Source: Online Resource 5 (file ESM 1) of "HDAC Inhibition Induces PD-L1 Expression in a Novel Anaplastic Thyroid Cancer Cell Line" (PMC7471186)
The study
The authors established a cell line, PF49, from the malignant pleural effusion of a 68-year-old man with anaplastic thyroid cancer. The cells carry a BRAF V600E mutation and a TERT promoter mutation. The authors test their growth, movement, tumour formation in mice and response to several drugs, with A375 melanoma cells as a reference.

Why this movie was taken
It belongs to the basic description of the line in culture. It most likely shows untreated PF49 cells; the file has no caption, so cell line and treatment are inferred from the text. Single panel, inverted phase-contrast microscope, no fluorescent marker, 37 °C. The methods give one image every 10 min for 72 h, but the printed clock (date and time, bottom left) runs from 19 March 2017, 15:34 to 24 March, 16:12, about 120.6 h. No scale bar.

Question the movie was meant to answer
How do these cells behave in culture over several days, including whether and how much they move?

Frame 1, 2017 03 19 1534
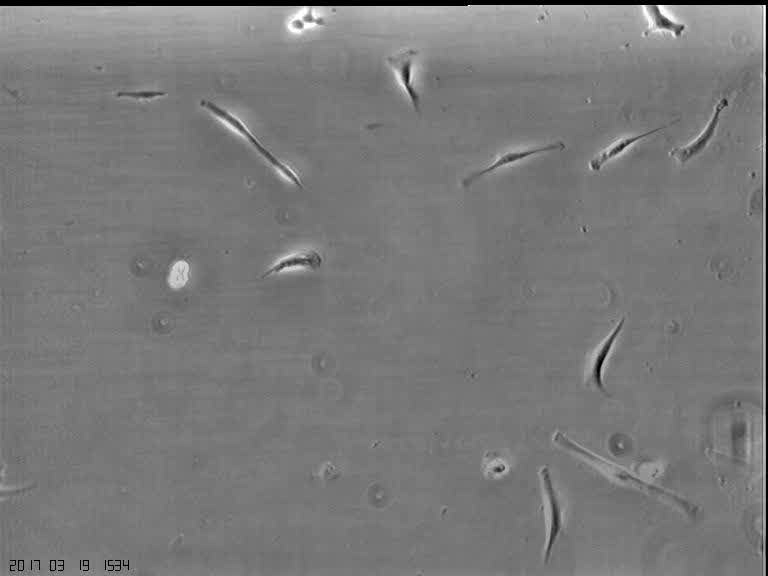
These are most likely PF49 cells, an anaplastic thyroid cancer line that lives singly on the culture surface, with none of the cell-to-cell cohesion of normal thyroid epithelium, which forms polarised follicles. About a dozen cells lie far apart, most of them slender spindles with two tapering ends, a mesenchyme-like form consistent with anaplastic carcinoma. In other migrating cells, actin polymerisation pushes out a leading lamella, adhesions grip the substrate and myosin pulls in the rear. BRAF V600E keeps MAPK signalling on, which generally favours proliferation and often motility, while the TERT promoter mutation supports telomere maintenance. The movie tests how far such cells travel, and whether they divide or die, over five days.

At the start the cells are attached and spread, with ample free surface. Several are visibly asymmetric: one near the top edge has a broad fan at one end and a thin tail at the other, suggesting front-rear polarity, though a still cannot show its direction of travel. Longer spindles with similar ends may not have committed to a front. One bright, rounded cell with a faint waist and internal markings is probably in mitosis, perhaps late division, but a dying or loosely attached cell could look similar; the next frames should decide.

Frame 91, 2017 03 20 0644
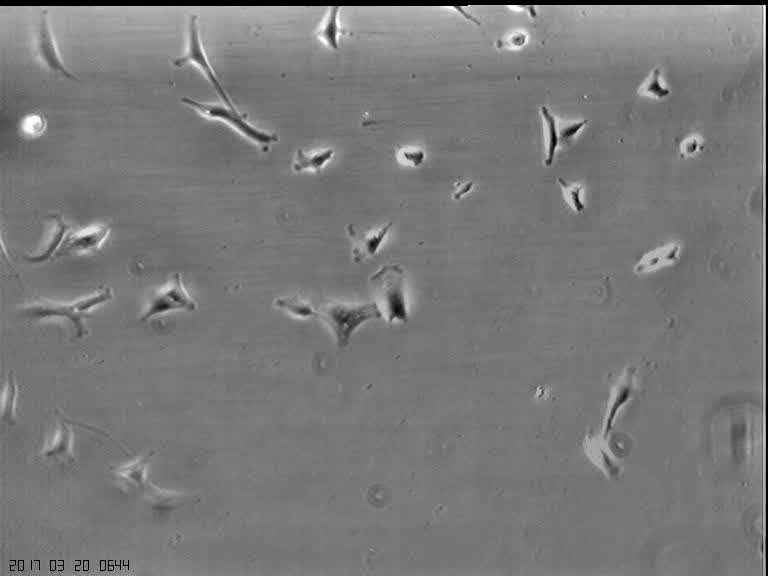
These cells both crawl and multiply: over about 15 hours the population in view roughly doubles, from about 14 to just under 30, and the original arrangement is lost. The rounded cell noted earlier was very probably in late mitosis: it flattened, and within two and a half hours two small cells had separated and were moving apart. Other bright, rounded cells appear later and many of the new cells are small, which fits further divisions, but motile cells also cross the field edges, so the doubling does not measure cycle time.

The slender spindle now looks like one transient state, not a fixed form, because many cells have become short, triangular or several-armed. Such cells probably extend competing actin-rich protrusions before one dominates. Near the centre, one cell with a broad lamella leading advanced about its own length in nearly three and a half hours on a fairly straight course. Most cells turn more often: followed outlines cover close to one typical cell length an hour along their paths, but a median of only about 0.4 in net displacement. Neighbours touch but form no cohesive sheet, consistent with weak adhesion.

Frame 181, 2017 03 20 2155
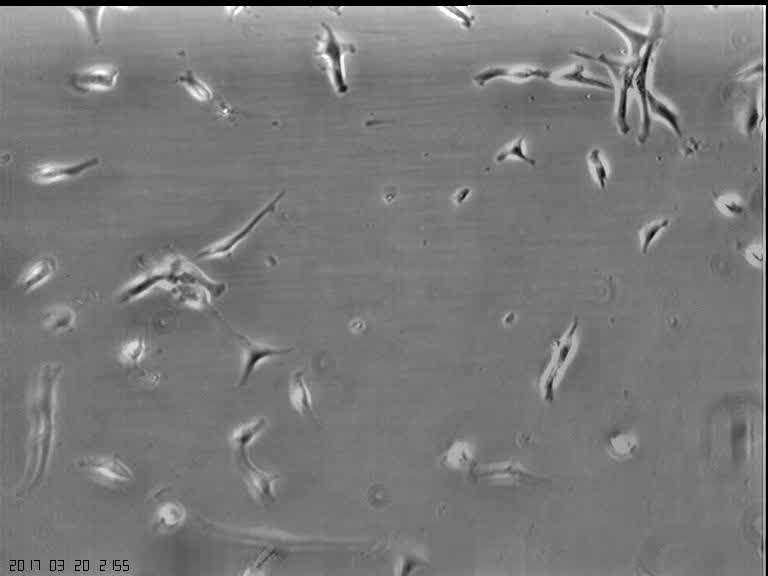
PF49 cells keep migrating individually while the population grows more slowly, from just under 30 to nearly 40 in view. Touching pairs of bright, rounded cells appear at times, as expected just after division, but cells entering from the edges could add to the gain.

Encounters now last longer: near the top edge, a few overlapping spindles become a tangle that persists for several hours yet keeps changing shape and place, and another loose group forms toward the left. Neither becomes a sheet, so contacts probably remain weak and dynamic.

Some cells stretch to several times the usual length, and a thin strand links the left-hand group to a three-armed cell that had been part of the group 40 minutes earlier. The strand is therefore probably a tail or retraction fibre drawn out as that cell left, its rear adhesions holding while the front advanced; the cell did not round up first, so a bridge between daughters is less likely.

At least one very small body near the centre has stayed put while others passed, so it is probably debris, not a new cell.

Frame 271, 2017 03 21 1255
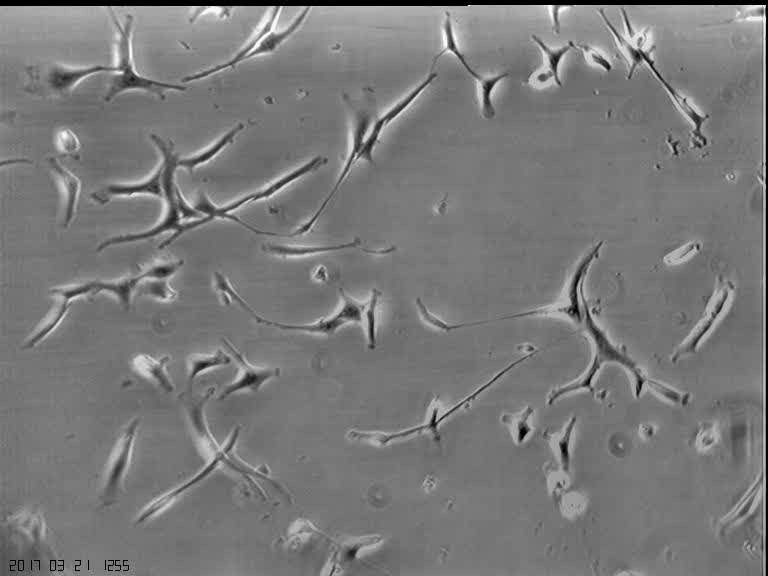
PF49 cells now spend more of their time linked end to end, so the population looks like a set of branched, open chains rather than scattered spindles. The links are temporary: the tangle near the top edge had loosened within about three hours, and other groups formed and broke up before the present branched clusters appeared, left and right of centre, over roughly the last five hours. Much of the surface is still bare, so crowding alone does not explain the grouping. Probably protrusions catch on neighbours, or cells crawl along one another, with junctions too weak to pull them into a sheet.

Many cells are also drawn out further. A fine process joins a small spindle to the right-hand cluster, probably a tail stretched as the cells moved apart, though a probing protrusion is possible. A debris clump toward the upper right has barely moved, so the rearrangement is true migration.

The population has clearly grown: my count rises from nearly 40 to the high fifties, and the area occupied by cells from about 11 to 20 per cent of the field. Stretching adds some of that area and edge traffic may add cells, but a few rounded cells fit continuing division.

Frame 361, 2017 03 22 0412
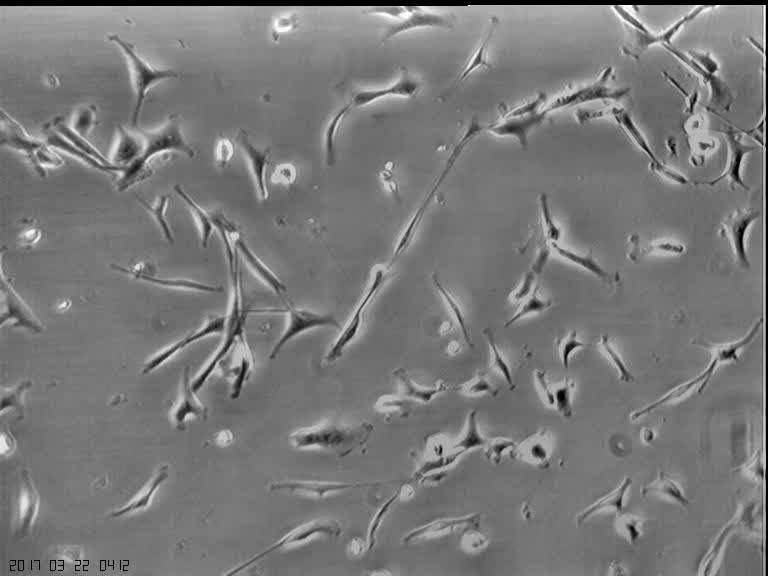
PF49 cells keep multiplying while their contacts are repeatedly made and broken. A count in the high fifties has become about 80, and the area they occupy has risen from about 20 to 27 per cent of the field, with many small spindles and three-armed cells now in the once sparse lower centre. Scattered bright, rounded cells fit continuing mitosis, although some could be dying or detached, and immigration may contribute. Since the start, occupied area has doubled about once a day, a net rate for this field and not a cycle time.

The branched clusters did not mature: the left-hand one had come apart within about five hours, then different groupings formed and dissolved nearby. Even at higher density the cells form no sheet, which supports weak, short-lived adhesion over progressive tissue assembly.

One long chain now runs from the centre toward the upper right. An elongated cell lay along part of this line less than three hours earlier, so the chain is recent. Probably cells joined end to end and were stretched by traction in opposite directions; following a neighbour's track is another possibility.

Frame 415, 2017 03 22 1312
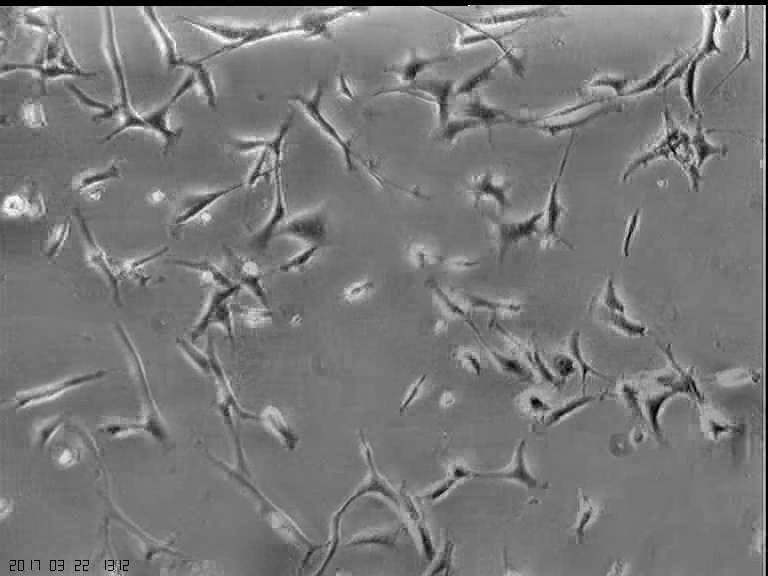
PF49 cells keep turning over their contacts rather than building a stable network. The long chain from the centre toward the upper right had kinked and begun to separate within about 80 minutes and was gone by three hours, so tension along it probably outlasted weak junctions. A vertical line of elongated cells left of centre was more durable, recurring in nearly the same place for almost three hours before splitting into a different branched arrangement. Cells may have been re-using a track there, but their identities cannot be followed securely.

Growth continues but more slowly: about 90 cells are in view, occupying some 30 per cent of the field, and bare surface persists between chains.

Rounding here is not always mitosis. Right of centre, a large round cell with one dark centre has kept its form for all nine hours, drifting only a little. A spindle crawled up, lay beside it like a daughter and moved on, leaving it unchanged. Nine hours far exceeds an ordinary mitosis, about one hour in HeLa cells [PMC3180452], so it is probably arrested, damaged or poorly attached. A small bright sphere in the upper left has also stayed put, for more than seven hours, so it is more likely a dead cell or debris.

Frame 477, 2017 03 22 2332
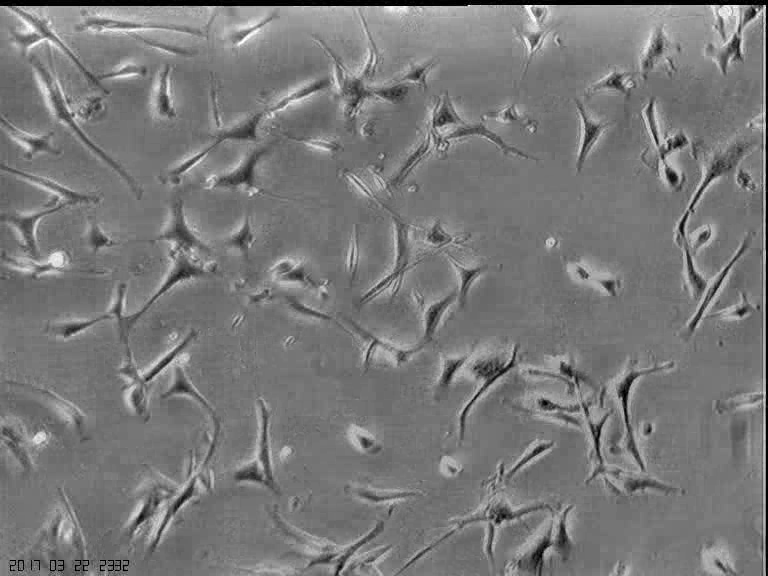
PF49 cells keep rearranging without settling into tissue, while growth stalls: roughly 90-100 cells are in view, and the area they occupy, about 30 per cent of the field, is unchanged over ten hours. Slower division, death and departures could each contribute. A joined, bright-edged pair right of centre is probably two neighbours that met, because two separate cells lay there an hour earlier. In the upper left, a rounded cell was replaced at the same spot within about three hours by a spindle, probably by re-spreading, with or without division.

Rounding also has other outcomes. The large round cell right of centre kept its form until about 20:30, some 16 hours since 04:12, with no division visible; spindles then crowded over it. That is far too long for normal mitosis and suggests arrest, damage or poor attachment. In the upper left, a bright, stationary body gave way to a granular one that persists, so one cell may have died.

Migration still breaks contacts: the star-shaped cluster at upper right had loosened within two hours. Multi-armed cells at left are now joined by fine strands, probably protrusions or stretched tails. A chain near the right edge has recurred for about three hours, shifting as its members move.

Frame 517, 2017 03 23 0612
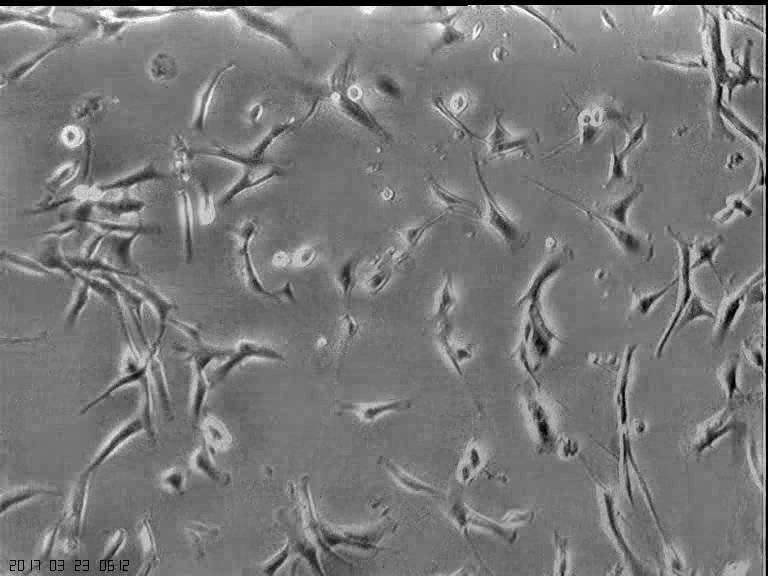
PF49 cells are now gathering unevenly: on the left many elongated cells lie across and alongside one another, while much of the middle stays bare. Occupied area has edged up from about 30 to 33 per cent of the field, so growth is slow at best. The left-hand group keeps exchanging contacts and angles, so this is probably local crowding of motile cells that align on meeting, with no sheet forming. A vertical group at the upper right edge has recurred for over five hours, although its outline keeps shifting, so some contacts or preferred tracks outlast the brief links seen earlier.

Cell division probably continues: a touching pair of rounded cells left of centre appeared within about 80 minutes, and another rounded pair sits at upper right, though detached cells could look alike. Death is better supported near the top left, where a bright, contracted cell gave way within 40 minutes to a dark, granular sphere that has stayed put for nearly three hours. The older granular body nearby also remains, strengthening its reading as a dead cell or debris.

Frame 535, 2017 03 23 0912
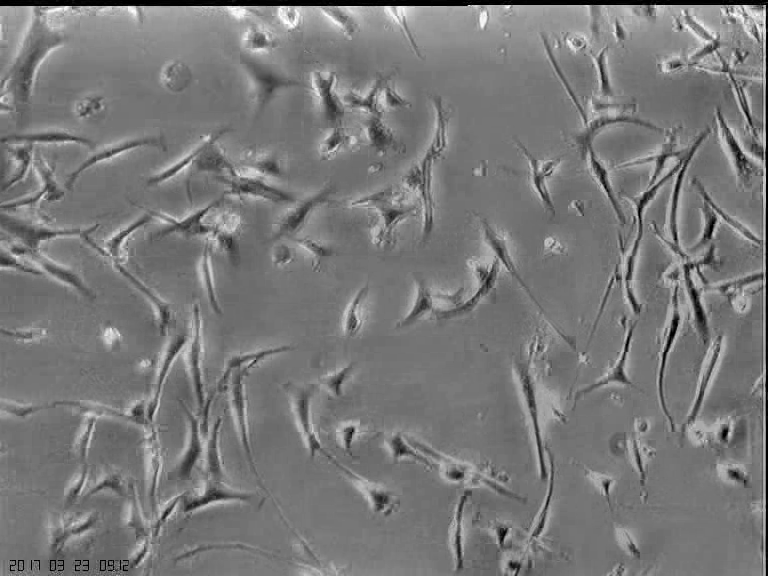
PF49 cells redistribute rather than settle: the crowd on the left has fanned out into separate spindles and a looser branched group below, while elongated cells now gather at right, aligned or crossing. The vertical group at the upper right edge, which had looked longer-lasting, has also opened into crossing spindles, so even durable contacts seem reversible. Occupied area has risen from about 33 to 37 per cent of the field, from spreading, growth or both.

Right of centre, what is probably one cell shows the crawling cycle: its body moved away while its tail drew out to a fine strand over about 80 minutes, and the tail was mostly gone 40 minutes later. Rear adhesions probably held, then gave way to myosin-driven retraction.

Division gets better support at left, where a bright, rounded cell became a doublet within 40 minutes, then gave way to flatter cells over the next 40. Death is probable nearer the centre, just right of it: a large, rounded cell with a dark middle turned bubbly by 08:32 and had collapsed to a small granular clump by 09:12, as a dying cell breaks into blebs. Near the top left, the dark sphere has shifted slightly and become paler and smoother without spreading, which still fits a dead cell.

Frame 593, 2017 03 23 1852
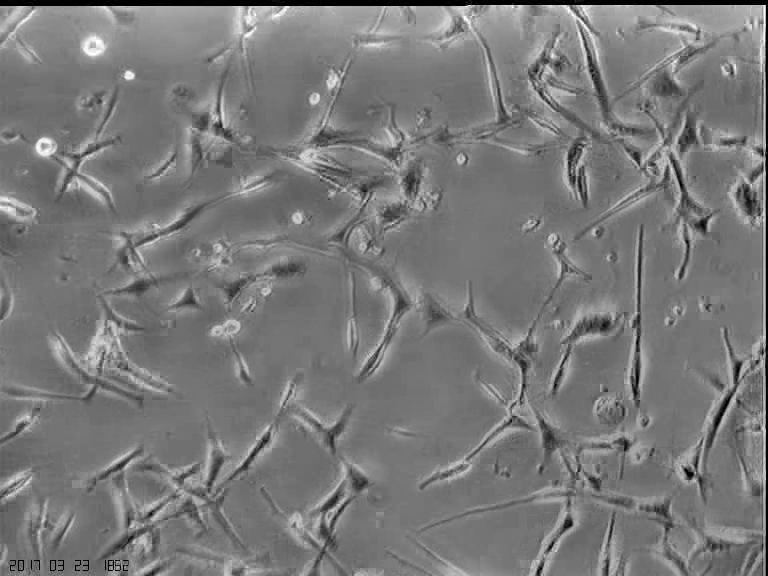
PF49 cells have spread into the once-sparse middle and linked into an open, branching chain running from upper left of centre to lower right. Only parts of it were there 100 minutes ago, so it is recent and probably as reversible as its predecessors. The crowd at right shows the same turnover: it packed into an aligned knot, re-formed as a vertical line, then opened into crossing spindles. Well over 100 cells are probably in view, but occupied area, about 37-38 per cent of the field, has hardly changed in nearly ten hours, so net growth is slow.

Right of centre, a fine strand kept nearly the same line for about three hours after 09:12. Some tails or tracks therefore probably outlast the quick retraction seen earlier.

Left of centre, a rounded cell was covered by a spindle within an hour, and two bright bodies now sit there; they are small and unequal, so they could be blebs or debris around a rounded cell more than fresh daughters. Cell death probably continues too: toward lower right, a cell near the strand's far end rounded up at about 10:30 and became a large, granular sphere that has stayed close by for more than eight hours without dividing or re-spreading. The two new haloed spheres at upper left could be mitotic or detached.

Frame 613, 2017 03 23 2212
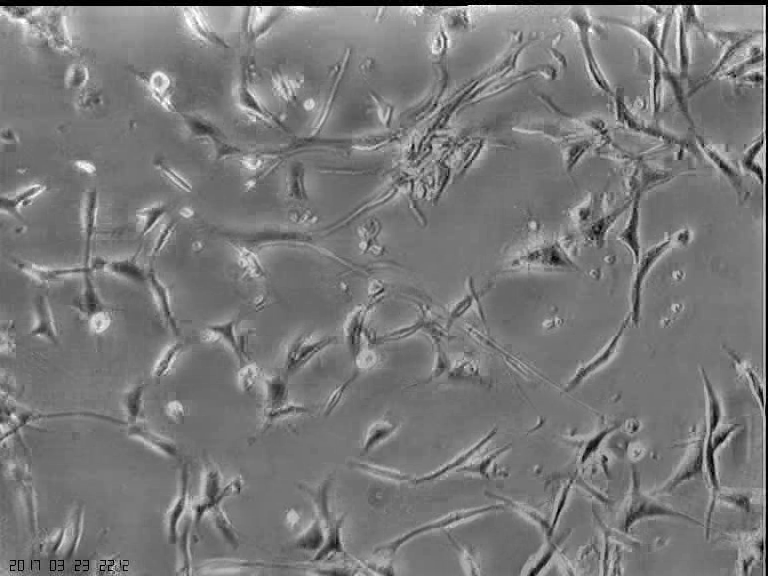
PF49 cells dismantle one network while building another: the chain through the middle had broken by 20:12, leaving fine, nearly straight strands along part of its old line, probably stretched tails or retraction fibres. Meanwhile, cells above the centre have packed into a dense knot with long spindles radiating from it. The knot has tightened over about two hours, so contacts there currently outlast their neighbours, though overlapping cells could look equally dense. At left, a long strand to a branched group vanished within about half an hour, as expected when a tail retracts or a contact fails.

Division gets good support in that left-hand group, where a bright sphere gave way within about 40 minutes to two elongated bodies side by side. Of the two haloed spheres noted earlier, the lower was replaced by spindles, which favours a living cell re-spreading over a dead one. The large granular sphere at lower right has gone, probably detached. Net growth remains unclear.

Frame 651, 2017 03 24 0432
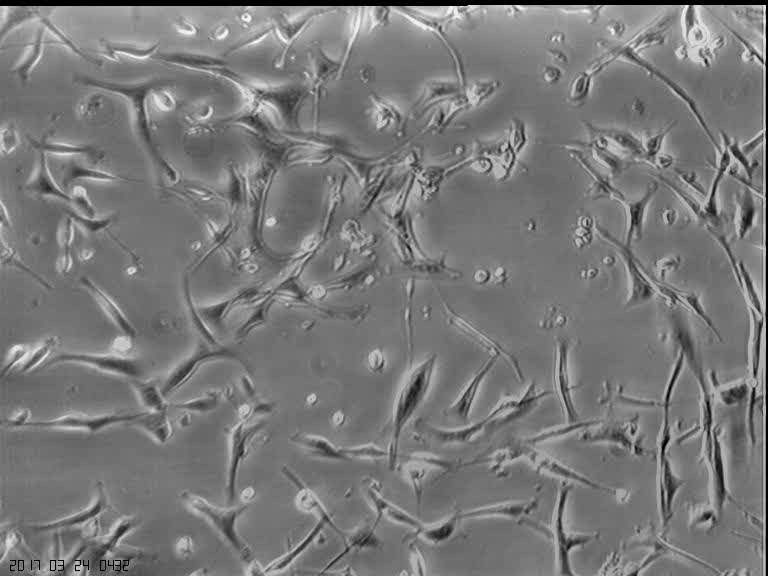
PF49 cells dismantled the dense knot above the centre within about an hour. Its spindles drew out into a long, roughly horizontal chain that kept its general course for over four hours, with breaks now appearing. To its left, another packed group had formed by 01:32, then opened into the present loop around bare surface. Tight packing still does not mature into cohesive tissue, which again favours weak junctions and continuing traction.

Not everything is brief: near the right edge, vertically aligned cells recur for more than six hours, and a fine strand right of centre kept nearly one line for about five, perhaps as an anchored tail or residue left by a migrating cell. Below centre, a broad spindle crept less than its own length in three hours, so speeds vary.

Two rounded cells at upper left gave way to a crowd of spindles after 00:12, consistent with re-spreading, possibly after division. The old granular body nearby remains, still probably dead. Bubbly spheres at upper right could be dying or detaching. Occupied area has risen from about 37 to 42 per cent of the field in six hours, so modest net growth is likely, though spreading and debris add to it.

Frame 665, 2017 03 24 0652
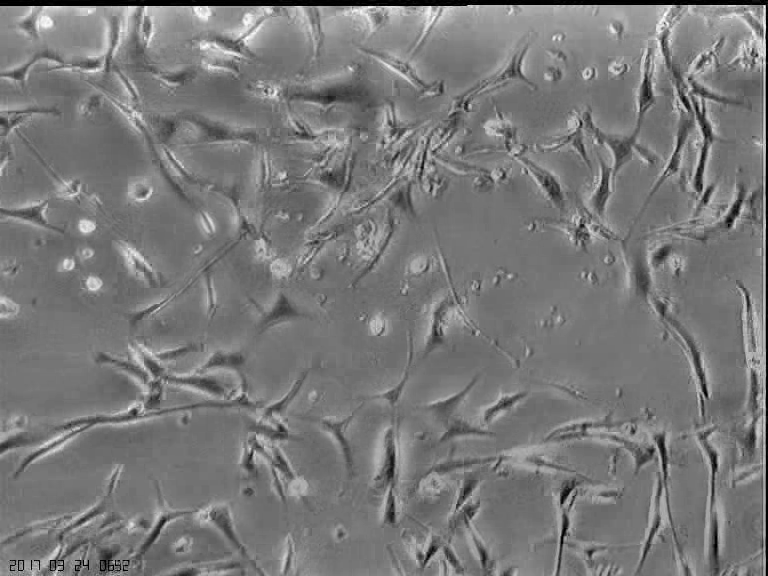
PF49 cells take the loop left of centre apart while building a new bundle beside it. The horizontal chain above the centre broke up within the first hour, and its spindles gathered into a diagonal, roughly aligned group that has lasted about 80 minutes with shifting members. Crowding thus continues to produce temporary alignment, not cohesive tissue.

Two cells leaving the old loop show different dispersal. Below it, a small triangular cell emerged from a tight, bright cluster and now stands alone on bare surface. Beside it, a straight spindle lengthened steadily over the last 40 minutes: its far tip advanced while the near end stayed at the junction, so its rear adhesions or contacts probably still hold.

Below centre, what is probably the slow broad spindle has moved faster than before, so its speed varies with time.

At left, several spheres now lie in cleared space. One with a dark centre has drifted for about 40 minutes without spreading; mitosis, detachment and death all remain possible. Net growth is unclear.

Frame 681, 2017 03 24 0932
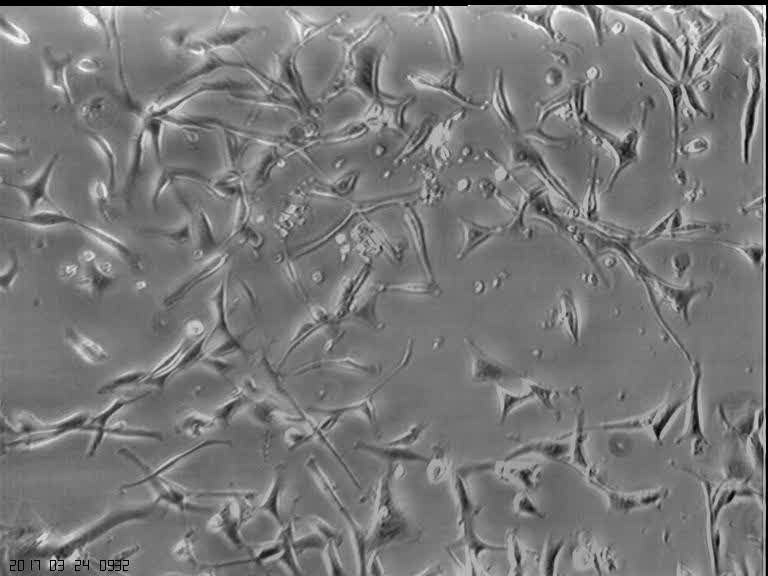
PF49 cells convert the diagonal bundle above the centre into a wide, open web: it loosened within 80 minutes and had mostly dispersed by 08:52. To its left, spindles converged into a hub by 08:52 and now radiate from it. At the upper right edge, the vertical alignment opened into a fan, so that contact too rearranges. The right-hand diagonal chain kept its course throughout, tethered below by a long strand, so turnover is uneven.

The straight spindle that had been lengthening was gone by 07:32, with a compact cell near its far tip, so its rear attachment probably released.

The dark-centred sphere was replaced by a flattened cell within 40 minutes, which favours a living cell re-spreading. Where several strands met in the upper left, a bright sphere appeared by 08:12, persisted, then gave way to small rounded bodies; mitosis with retained retraction fibres and death both fit. A granular clump near the centre stayed put and is probably dead material. Net growth remains unclear.

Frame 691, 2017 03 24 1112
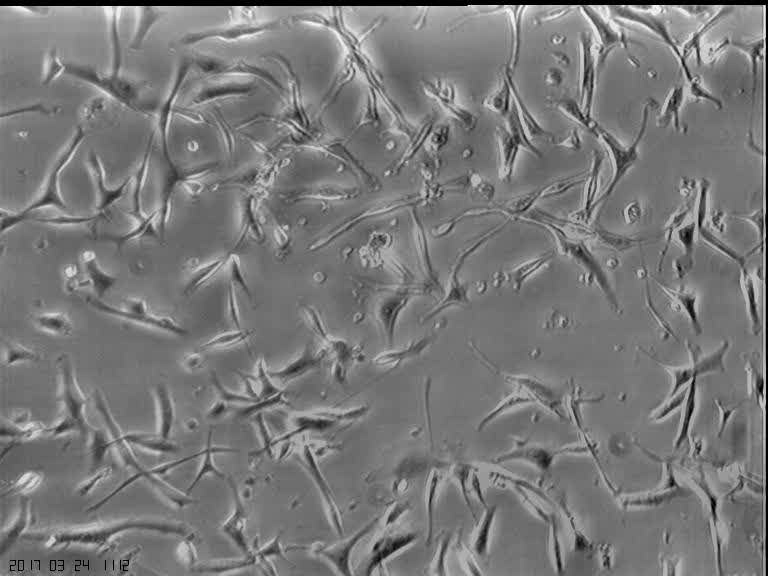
PF49 cells turn over even the contacts that had seemed steadier. The right-hand diagonal chain lost its lower course: its long tether first thinned to a faint strand and by 11:12 only fragments remain, while the upper cells form a more curved line reaching toward the centre. Continuing traction probably outlasted the weak contacts below. At upper left the hub opened as its radiating spindles separated, leaving one long, roughly vertical cell or chain beside a bare patch. The upper-right fan dispersed too, while below centre a loose chain became an arch with several spindles hanging from it.

At left, a bright sphere disappeared within about 20 minutes, and spindles now cross that area; re-spreading or detachment both fit.

The central granular clump stays put, still probably dead material. A second clump to its left shifted and stretched among crossing cells by 11:12, so migrating cells probably drag debris, and displacement alone does not prove a body is alive. Net growth remains unclear.

